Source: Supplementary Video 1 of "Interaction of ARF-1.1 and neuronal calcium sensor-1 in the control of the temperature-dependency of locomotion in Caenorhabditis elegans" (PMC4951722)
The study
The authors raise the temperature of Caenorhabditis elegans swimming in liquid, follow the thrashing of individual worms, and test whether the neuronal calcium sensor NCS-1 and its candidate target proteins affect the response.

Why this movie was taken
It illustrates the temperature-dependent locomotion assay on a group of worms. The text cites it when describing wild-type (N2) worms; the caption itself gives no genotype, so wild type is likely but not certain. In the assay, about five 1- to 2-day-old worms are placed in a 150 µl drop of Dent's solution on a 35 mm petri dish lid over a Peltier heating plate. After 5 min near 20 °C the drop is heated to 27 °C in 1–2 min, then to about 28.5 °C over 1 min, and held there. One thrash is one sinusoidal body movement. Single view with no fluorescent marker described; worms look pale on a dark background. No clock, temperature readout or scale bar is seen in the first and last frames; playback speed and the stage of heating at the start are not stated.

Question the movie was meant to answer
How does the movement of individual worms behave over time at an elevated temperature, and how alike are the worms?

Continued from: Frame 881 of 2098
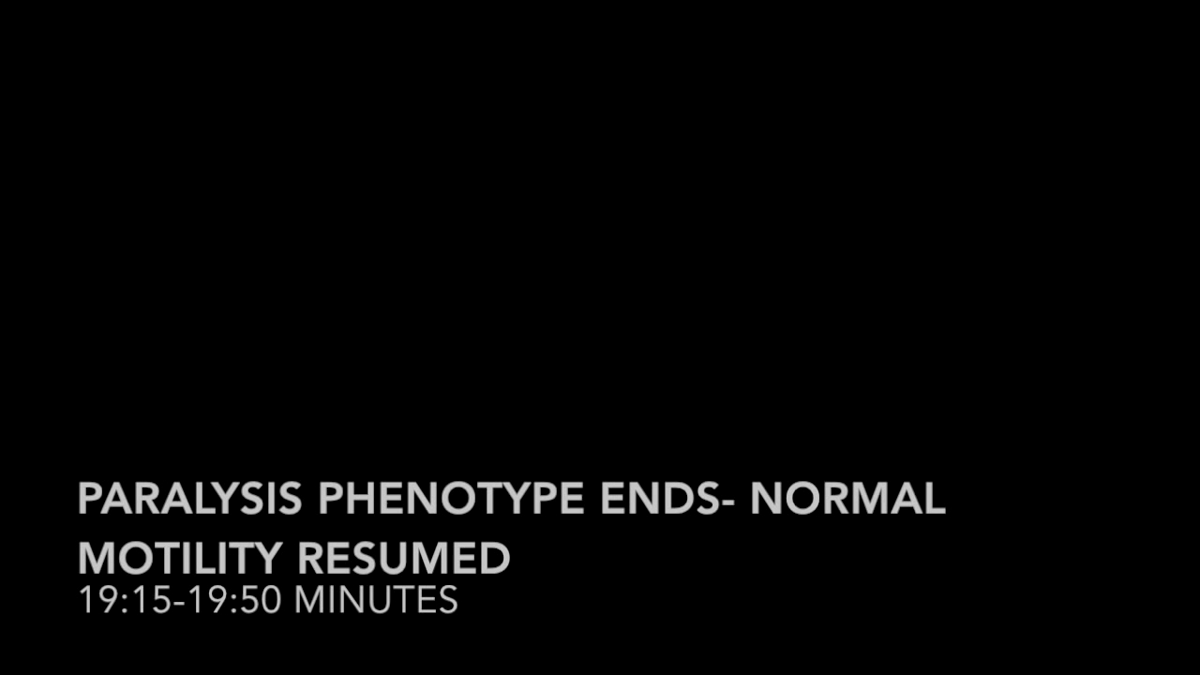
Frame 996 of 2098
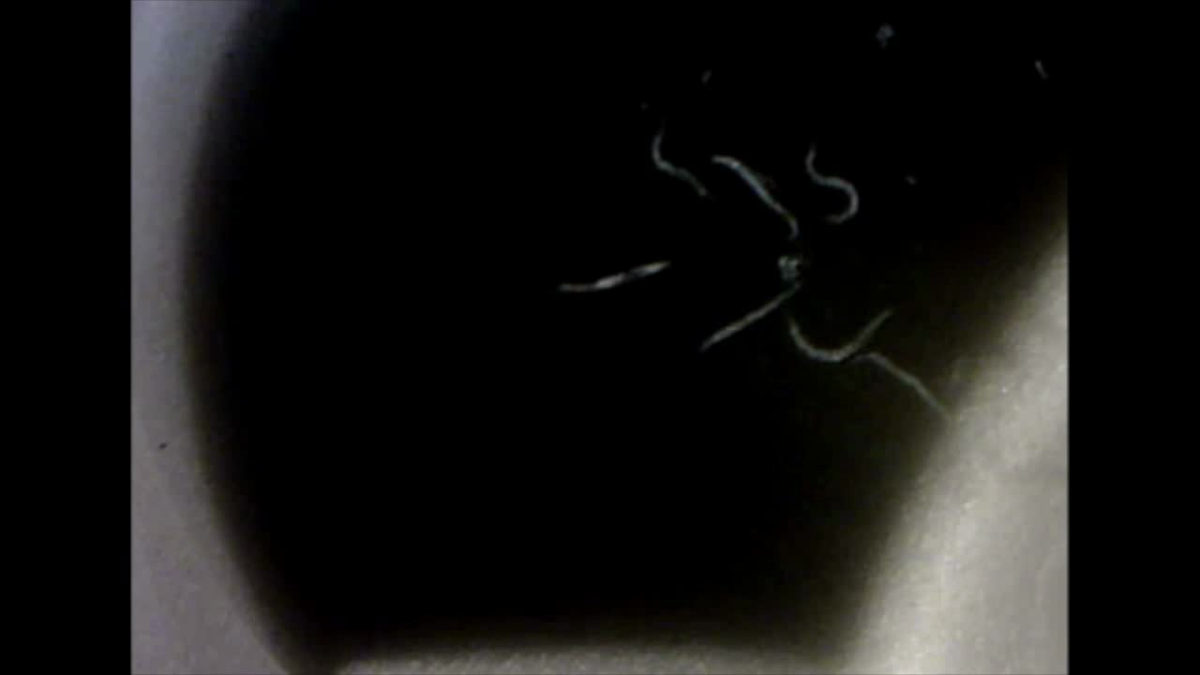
The worms are back on screen about twelve minutes after the paralysis clip by the authors' clock, but this first view cannot yet show that their motor circuits have restarted. Seven worms are visible, the same number as before, each with its own posture: two in S shapes, one in a deep U, one gently waved and three nearly straight. Bodies bent to opposite sides along their length fit travelling waves of muscle contraction, yet worms frozen in mid-stroke would look the same. None has the smeared outline of a fast sweep, so thrashing is not demonstrated.

No worm carries a ring at its tip any longer. A granular clump of similar size now lies free beside two worms' ends, which fits the earlier ring having been debris, not a tight muscular curl.

About 1,100 frames remain, close to 35 seconds at a little over 30 frames per second, which supports reading the cards as clip lengths. The test is whether each worm now reverses its bends repeatedly.

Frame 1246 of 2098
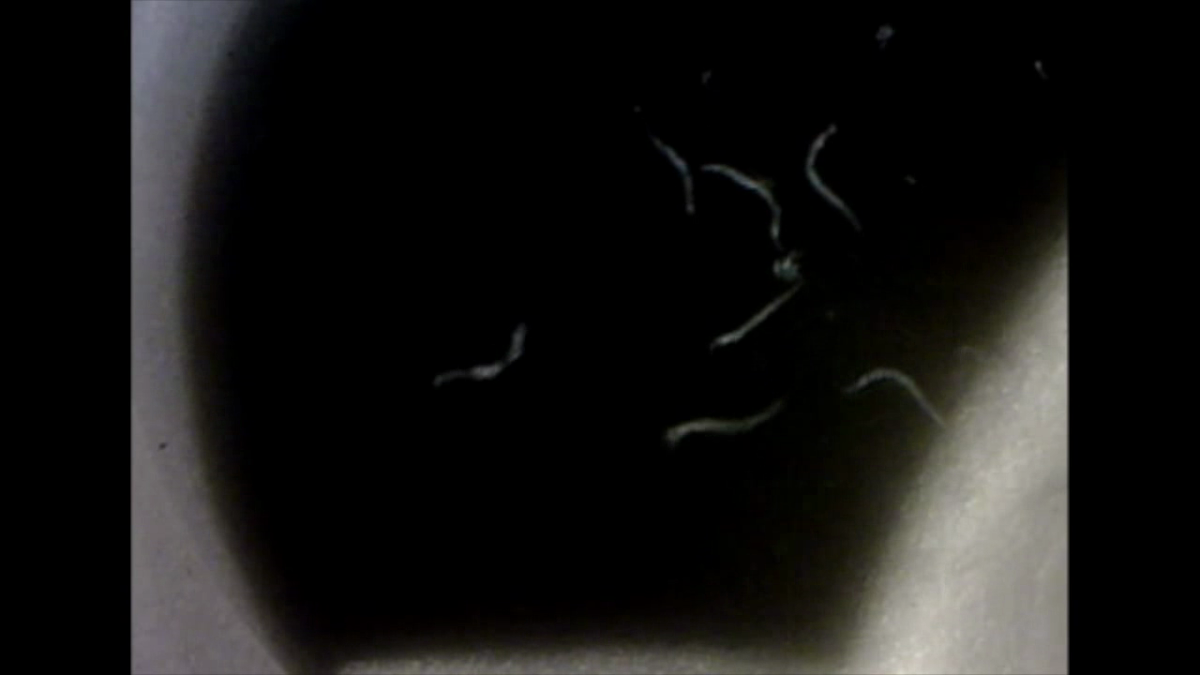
The worms' motor circuits are restarting, but at two very different speeds. Two worms thrash at about 1.5 strokes per second, close to the start-of-assay rate, and swim a body length or more: the worm lying farthest into the drop, and the U-shaped worm, which leaves the group. Their fast, ordered bends show rhythm, transmission and muscle relaxation all working.

The other five move slowly. The worm at the lit edge and the uppermost one nearer that edge need about three to five seconds for a full swing to one side and back, and the other uppermost worm changes side only once. Of the two beside the clump, one slowly flexes its free end while the other end stays put, so it may be snagged, and the other just deepens its arch and never changes side. The edge worm and the uppermost pair are clear of the clump, so snagging cannot explain their slowness.

Slow bends that still change side suggest that muscle can contract and yield but the alternation is paced too slowly. Silencing GABAergic motor neurons also slows swimming (PMC7986531), so weak reciprocal inhibition is one guess. If these are the same animals, at least some stalled ones have regained movement, favouring a reversible block, although "normal motility" so far fits only two. The temperature remains unshown.

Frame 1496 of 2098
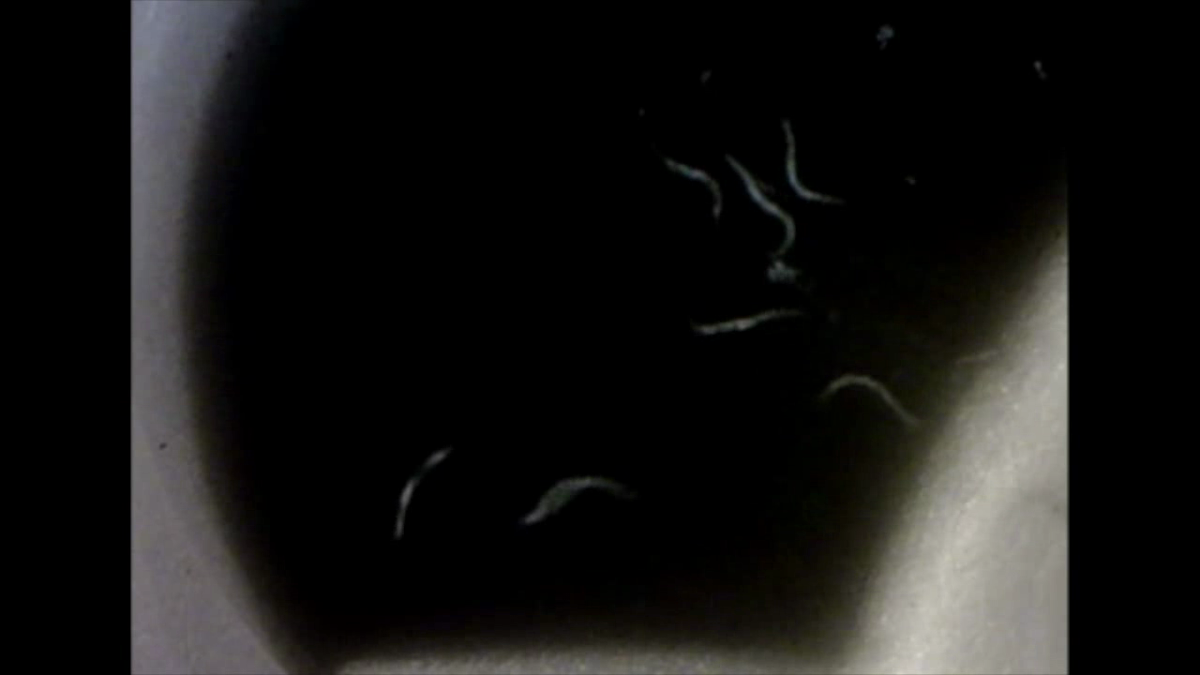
All seven worms' motor circuits now produce alternating bends, but five of them still do so far below thrashing speed. The two worms swimming out into the drop keep about 1.5 strokes per second and each cover a body length or more, and their outlines smear as the body sweeps sideways. The worm at the lit edge needs about four seconds for each arch-to-U-and-back cycle, and the lower worm beside the clump about the same.

The upper clump worm changes side for the first time, from an arch to an opposite-facing J and back, and the lower one's end comes clear of the clump without its rhythm quickening, so snagging was not the only brake. Among the uppermost worms, the one farther from the light visibly accelerates: its reversals come every two seconds at first and about every second at the end.

The slow worms' bends are as deep as those of the fast swimmers, so muscle force and relaxation are largely back. What lags is probably the pace of switching between sides, set by motor neurons, premotor drive or stretch feedback. Recovery therefore looks graded, with each worm's rhythm speeding up on its own schedule. Without the temperature, adaptation to heat cannot be told from cooling.

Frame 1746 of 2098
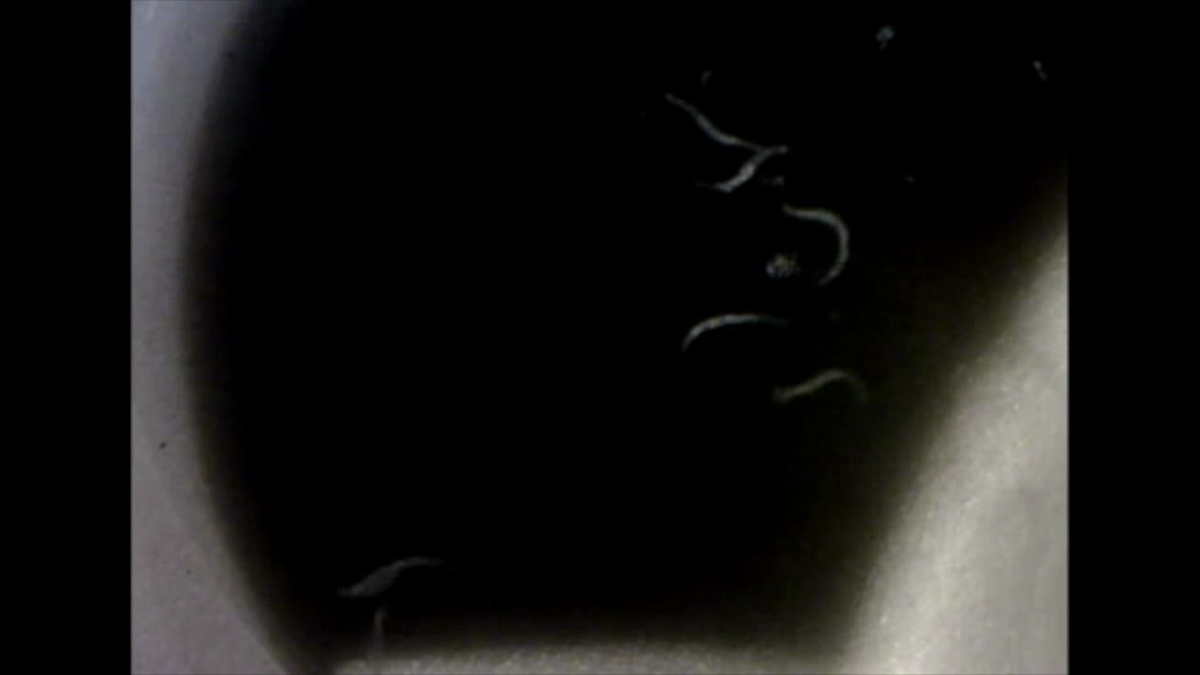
The recovered motor circuits keep alternating and more of the slow ones quicken. All seven worms keep changing bends and none freezes again, about 25 seconds into the recovery clip. The worm nearest the lit edge still swings between arch and U, but its cycles become shorter and less regular, two to three seconds instead of four. The uppermost worm that had begun to accelerate reaches more than half a stroke per second before it overlaps its neighbours. The worm below the clump, although free, keeps a cycle of about four seconds with long-held bends.

The two worms farthest into the drop still thrash at about 1.5 strokes per second and swim on about one to one and a half body lengths toward its margin, so bending waves are passing along the body in order, though drift may add to it. They meet and cross yet keep bending, as do the uppermost worms where their ends overlap, so any touch input does not visibly halt the rhythm.

The upper clump worm keeps one end at the clump at first, then pulls clear and forms a deep C, so snagging added to its slow start. The group now spans a several-fold range of stroke rates in the same drop.

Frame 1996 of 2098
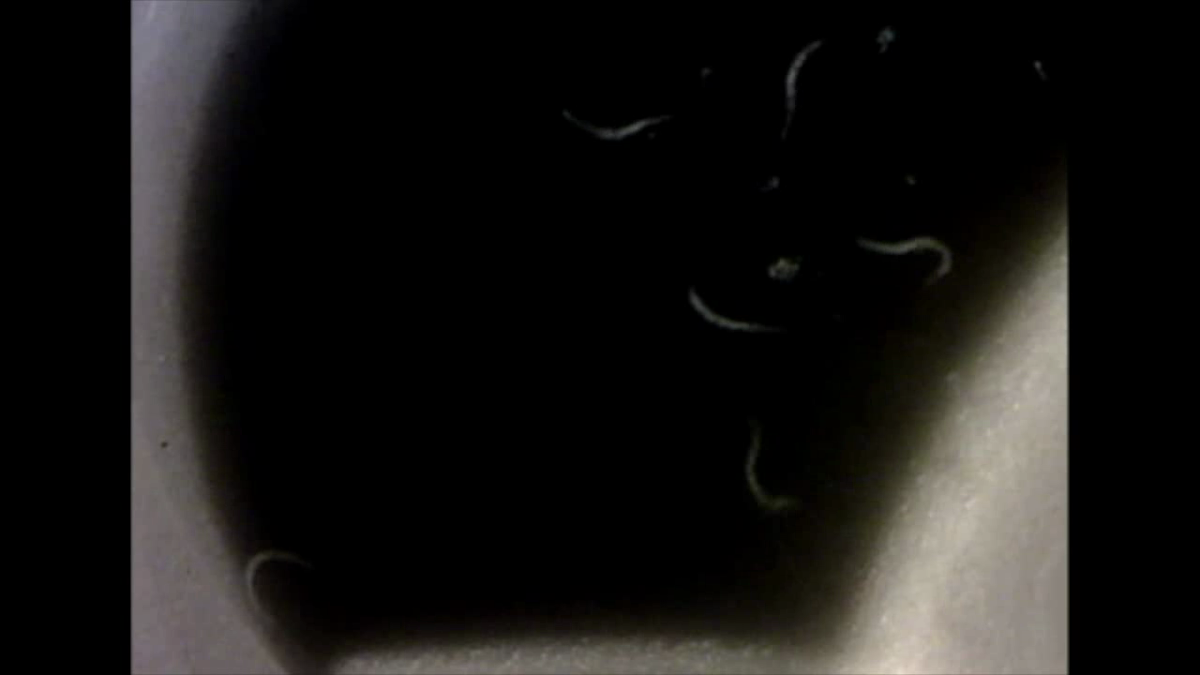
The motor circuit of the worm nearest the lit edge shifts gear. After slow swings of two to four seconds, it changes within about a second to regular thrashing at about 1.3 strokes per second, near the fast swimmers' rate, and begins to travel away from the group. So quick a change, with the bends no shallower than before, looks like a circuit passing from a slow to a fast mode of alternation, not muscle gradually regaining strength.

Its neighbours are mixed. The uppermost worm nearer the light also thrashes at about 1.3 strokes per second, while the other strokes quickly at times but once holds a C for over a second. The worm freed from the clump swims toward the light with shallow or straight postures and irregular reversals. The worm below the clump, lying free, still needs four seconds or more for each cycle, the slowest of the group.

One of the pair at the far margin strokes steadily, then closes into a ring and reopens to an arch, so its muscle can contract strongly and still relax. Its partner disappears at the margin, leaving six worms visible, so the seventh's motor state can no longer be followed.

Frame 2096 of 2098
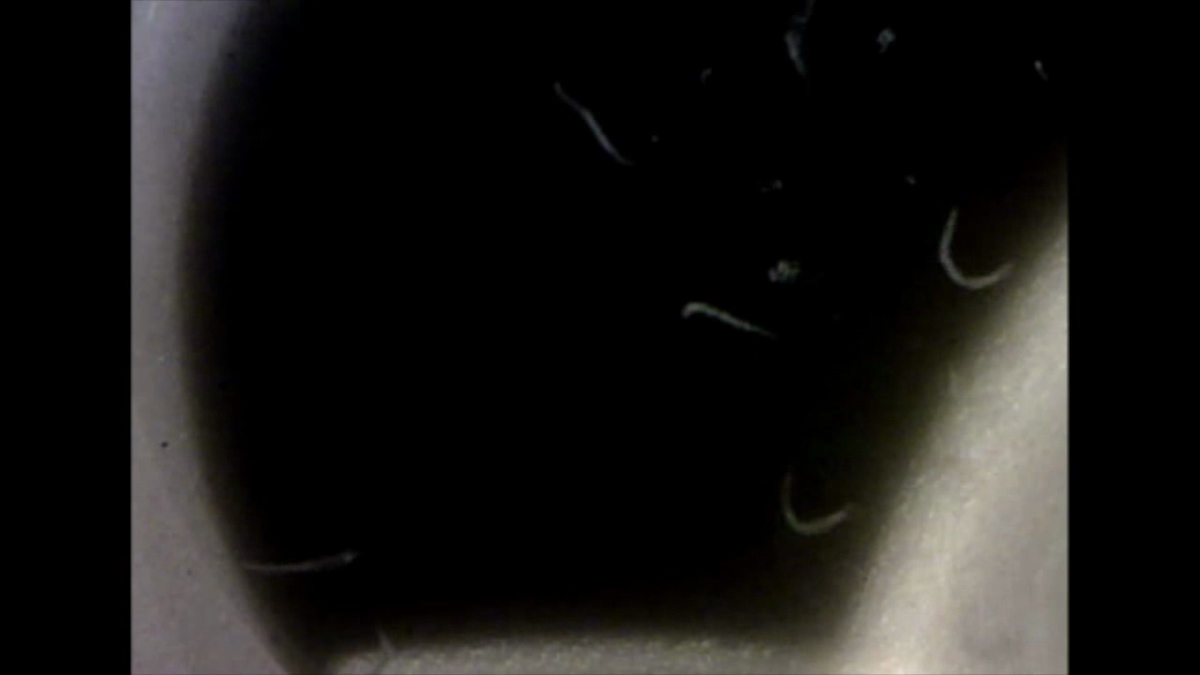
The worms' circuits still drive bending as the footage ends, but recovery remains uneven. The two worms nearest the lit edge thrash at about one to one and a half strokes per second, the freed one now with deeper, more regular reversals than before. The uppermost worm also keeps that pace before swimming partly out of view.

The worm below the clump is still the slowest: over about three seconds it only relaxes one shallow curve to straight and hooks one end. Seen after its earlier four-second cycles, this is one slow half-swing, not a new arrest. Two others close into rings for a little over a second, then reopen. Sustained one-sided contraction probably holds each ring, as in deep turns; the start-of-assay worms also made rings and held bends, so these need not be lingering heat effects.

Overall, the movie supports a reversible block that struck worms unequally and wore off unequally, with at least one worm still far from thrashing at the end. Without temperature or genotype controls, it cannot separate adaptation from cooling or assign a role to NCS-1.

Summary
*C. elegans* swims when motor neurons alternately excite and relax opposing body-wall muscles; heat should alter the excitability of neurons and muscle. The opening card labels the first clip (frames 121–437) as the start of the assay, normal motility, 0:00–0:10. Most worms there make about 1.5–2 strokes per second, although one holds repeated C bends and the edge worm passes through shallow, straight and slow, deep phases before any heating. A second card labels paralysis onset at 6:50–7:00. In that clip (frames 561–873) five of seven worms are still or nearly so, most in fixed bends; one bends slowly; and one thrashes at nearly two strokes per second before its bends become slow and one-sided near the end. A third card labels recovery at 19:15–19:50. From frame 997 two worms thrash at about 1.5 strokes per second and travel, while five bend deeply but need several seconds per cycle. Several of these then speed up; the edge worm jumps from about 0.25 to 1.3 strokes per second near frames 1750–1800. One stays slow to the end. Rates take the card ranges as clip lengths, which fits all three clips. The block was reversible for most worms; the minutes between clips are unseen.

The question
The movie answers largely, for this one drop. By the cards, worms go from normal thrashing to a near-complete stop and back, so movement at raised temperature is interrupted rather than steadily declining. The worms are not alike: at onset some stop, one is slowed and one still thrashes, and in recovery stroke rates differ several-fold, although all seven alternate by frame 1496. The two-fast, five-slow split in recovery resembles the earlier split of two bending and five still, but cuts break each worm's identity. No temperature is displayed, so recovery in sustained heat rests on the described assay. There is no constant-temperature control; from other work, worms in liquid also pause spontaneously for minutes (PMC2834598).

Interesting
1. Recovering worms bend as deeply as fast swimmers but switch sides far more slowly, and the edge worm changes to thrashing within about a second (frames 1750–1800). Muscle force seems to return before the fast rhythm. Silencing GABAergic motor neurons also slows swimming (PMC7986531), so weak reciprocal inhibition is one guess; lost premotor drive is another. I am confident of the rates and unsure of the cause. Calcium imaging of GABAergic and cholinergic motor neurons during recovery would test this.

2. Stopped worms mostly keep different bends rather than straightening together. The rhythm may freeze with residual muscle tone, although a limp worm in liquid could also keep a curve. I am confident of the postures and unsure of the cause. Light-driven muscle activation, with calcium imaging during heating, would show which stage fails.

3. The seventh worm thrashes at nearly two strokes per second, then holds one-sided arches and goes almost straight (frames 811–873). Alternation may fail before bending does, or this may be an ordinary pause or turn, as baseline worms also show held bends. Confidence is low to moderate. Longer tracking of single worms through the onset, with constant-temperature controls, would test this.

